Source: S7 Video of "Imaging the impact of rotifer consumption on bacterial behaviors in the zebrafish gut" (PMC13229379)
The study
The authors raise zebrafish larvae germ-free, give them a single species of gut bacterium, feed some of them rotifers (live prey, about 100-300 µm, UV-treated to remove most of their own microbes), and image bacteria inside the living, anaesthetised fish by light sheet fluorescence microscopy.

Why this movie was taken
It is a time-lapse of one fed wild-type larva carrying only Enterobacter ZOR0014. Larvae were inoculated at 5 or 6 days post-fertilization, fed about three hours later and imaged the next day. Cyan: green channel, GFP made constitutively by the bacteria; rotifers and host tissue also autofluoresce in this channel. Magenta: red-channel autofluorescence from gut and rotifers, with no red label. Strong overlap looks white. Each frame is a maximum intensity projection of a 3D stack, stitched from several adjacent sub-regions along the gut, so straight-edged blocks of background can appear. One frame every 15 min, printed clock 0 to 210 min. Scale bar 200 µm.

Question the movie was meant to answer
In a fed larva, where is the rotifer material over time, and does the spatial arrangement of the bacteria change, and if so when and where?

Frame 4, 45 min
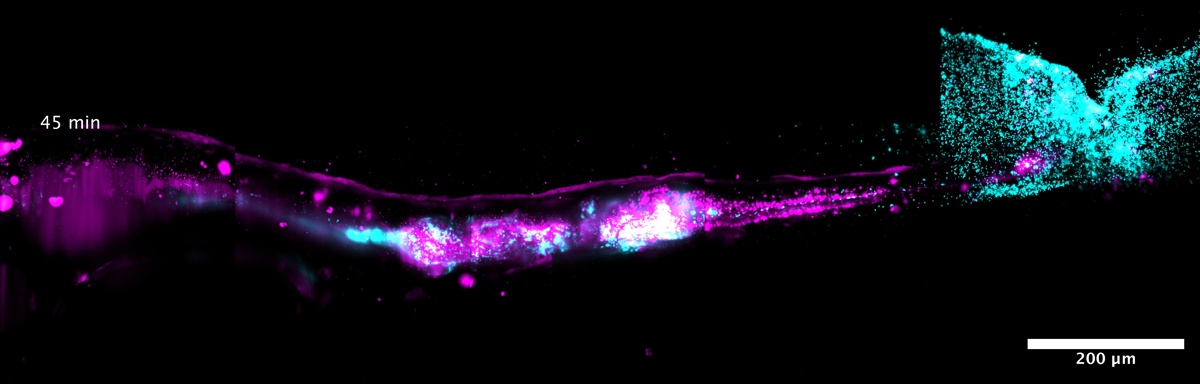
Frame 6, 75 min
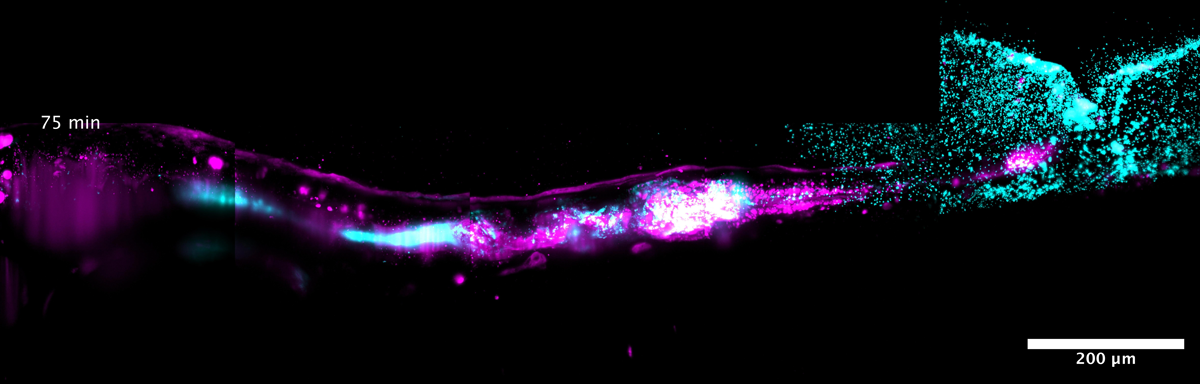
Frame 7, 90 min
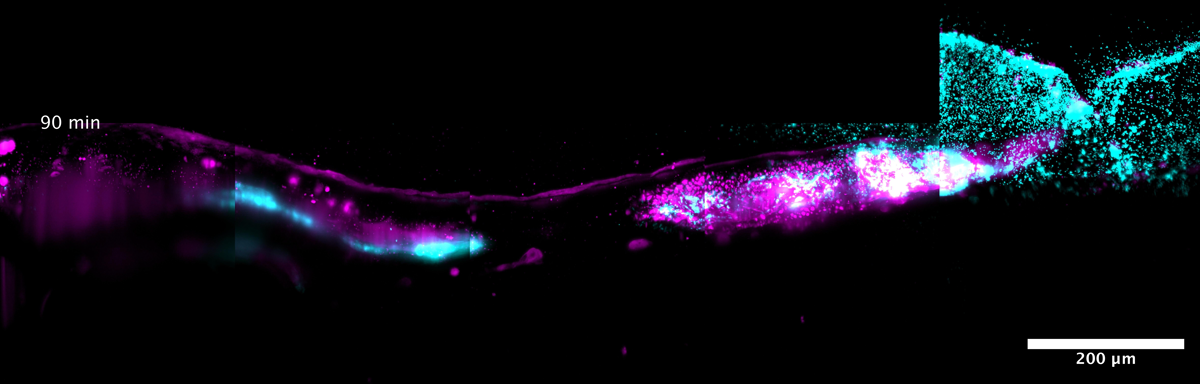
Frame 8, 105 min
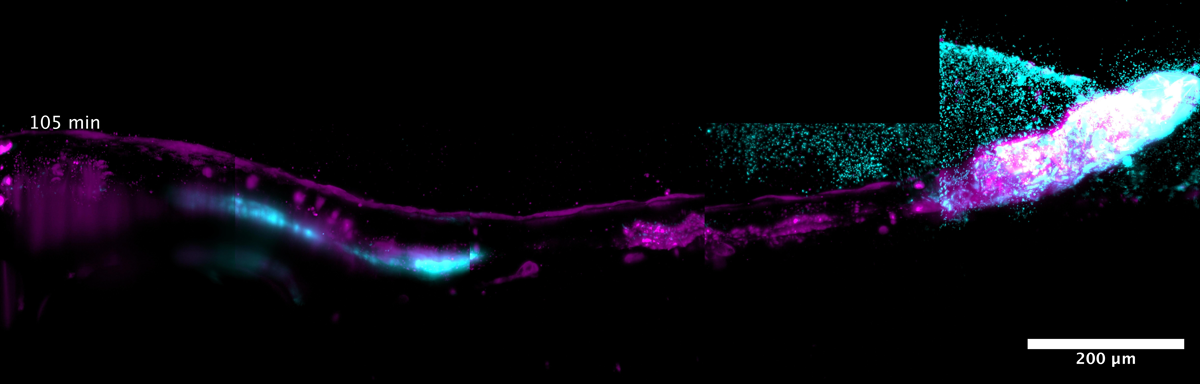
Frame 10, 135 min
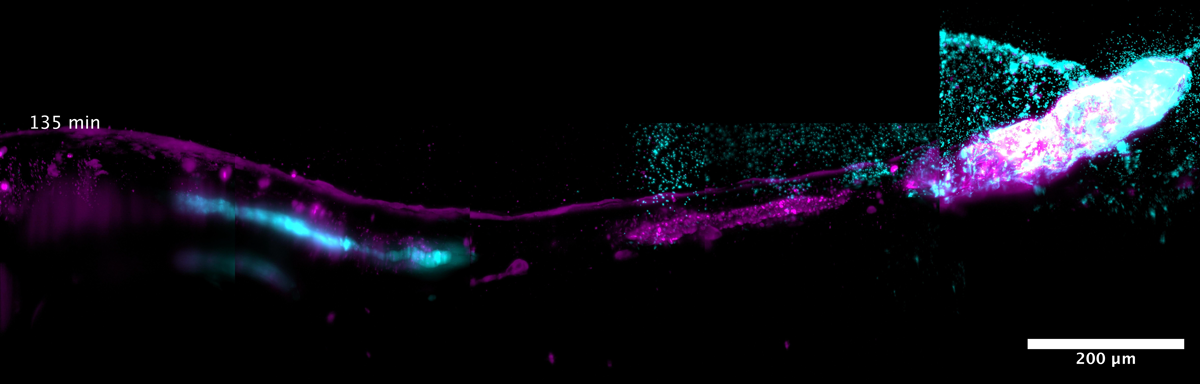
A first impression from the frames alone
Defecation purges the meal but spares a forward, food-poor population. Seen: the meal moves back about 240-290 µm by 90 min and packs across the vent by 105 min. The green-channel band behind it shifts only about 30 µm and leaves some 200 µm of dark lumen. GFP-rich patches travel with the food. Inference: if the band is bacterial, one propulsive event splits the population into an exported, food-associated part and a retained forward part. That would let a strain survive a purge without attaching to the wall, because it sits upstream of the contraction. Mucus, or a contraction that starts behind the band's rear end, could explain the retention. Caution: the band's rear end lies close to a tile seam, so its fixed position may be partly exaggerated.

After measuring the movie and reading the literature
Voiding a meal leaves front gut bacteria behind
In the one fed fish larva filmed, the rotifer meal shot to the vent within half an hour while a glowing, probably bacterial, band just in front of it stayed near its place and only drifted down the gut over the next hours.

What could not be tested comes first. This is 1 purge in 1 fish. No fed, colonised time-lapse exists among the 4 other movies opened, contractions are not resolved at 15 min, and the nearest control partly speaks against the reading: germ-free, fed S3 also has a green band in this region.

The displacement itself is real. Between 75 and 90 min the meal's granular front end went from about x=463 to 634-639 (about 220 µm) and its leading end moved about 275 µm. The band just upstream moved about 18-30 µm, or up to 67 µm at its front with a stricter threshold, leaving about 190 µm of dark lumen. By 105 min the meal lay through the vent notch. The seam worry can be settled for the key frame: at 90 min the band crosses the seam at x=470. At 120-135 min it is cut there, so its standstill then is exaggerated.

Is the band bacteria? Probably. The S3 band keeps its place for 285 min, though not perfectly unchanged. The S7 band beads, changes shape and moves away, leaving about 13% of the earlier green display intensity, and it resembles unfed Enterobacter cords in S4. Moving, glowing mucus is not excluded, and the band carries some red at 75-90 min, so it is food-poor at best.

Retention is temporary. From 150 to 210 min the rear end advances about 230 µm and the front empties. Between 30 and 45 min midgut green had already fallen 39% with midgut red unchanged and more speckle outside the body; but the hindgut blob lost red too and the front dimmed, so an earlier bacterial voiding is undecided.

The simplest explanation is ordinary peristalsis. In fed larvae contraction begins on the oral face of the bolus and descending waves accompany expulsion, so what lies upstream is spared at that moment. That this lets the strain persist is untested: no regrowth is shown and wall attachment was not examined.

The paper prints these frames in Fig 2I but describes them as Enterobacter re-forming aggregates after transit. A dense-looking band already lies behind the meal from 0 to 75 min, so re-aggregation need not explain all of it. Collapse with a remainder that regrows is established, including for Enterobacter. What is left as new is a food-bolus version in one fish. A fed germ-free purge and frames every few seconds would decide it.

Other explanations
1. Host or mucus autofluorescence (20%). For: S3 germ-free band at x about 300-500; Methods name mucus autofluorescence as the main background. Against: the S3 band keeps its place for 285 min, the S7 band moves and empties. But S3 is not perfectly constant: its correlation to frame 1 falls from 0.65 to 0.33-0.50 after the rotifer arrives. Moving, glowing mucus or food juice is not excluded.
2. Replacement (10%, could add): the old band partly leaves and material arrives from the bulb. For: a new bright piece at x=172-256 at 60 min; the threshold-100 front shifts 67 µm. Against: the rear piece keeps roughly its place and shape from 75 to 90 min.
3. Stitching or display artefact (3% for the main event). For: seam cut at 120-135 min. Against: at 90 min the band crosses the seam.
4. Re-aggregation of planktonic cells after transit, the authors' reading. May add to the band and its later beading; but a smooth dense-looking band is present before the purge, so it need not account for all of it. Cell state inside the band is not resolved in these projections.
5. Anaesthesia and agarose mounting shape the purge (not excluded).

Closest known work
Nearest: PMC7112236 (Wiles 2020, opened at keyword passages): over 90% of Vibrio motility-mutant populations lost in one collapse; residual small midgut aggregates and a few foregut planktonic cells restore the population; says this mirrors Aeromonas and Enterobacter. Same: one expulsion leaves a remainder. Differs: no food bolus. Left as new: a food-bolus purge displaced next to a near-stationary upstream band, in one fish.
PMC4961409 (Wiles 2016, opened at passages): Aeromonas aggregates purged within an hour, recovery in mono-association; Vibrio in the bulb persists through contractions. No food described in the passages read.
PMC8514234 (opened at passages): large aggregates expelled, remaining cells regrow; includes Enterobacter ZOR0014.
PMC8821699 (opened at passages): contraction begins on the oral side of the bolus. Mechanism; no bacteria tracked in the passages read.
PMC5760738 (search abstract only): egestion of bacteria with a food bolus in Drosophila.

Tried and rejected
Red-channel registration to measure drift gave erratic jumps of up to 17 px and was not used, so drift is checked only by eye: the red cell near x=540 stays roughly in place. G/R ratio as a bacteria-versus-food test rejected: displays differ between movies and saturate. An earlier bacteria-rich voiding at 30-45 min was considered and is left undecided, because the hindgut blob loses red as well as green and the front region dims. Magenta material at x about 625-825 after 105 min first looked like leftover food; it stays in place to 210 min and resembles a static patch in S3, so is probably gut wall. Counting cells exported against retained was rejected because of clipping and because the meal reaches the edge of the field. One script failed with a software error. S2 was not opened: the last opening re-opened S4 by mistake.

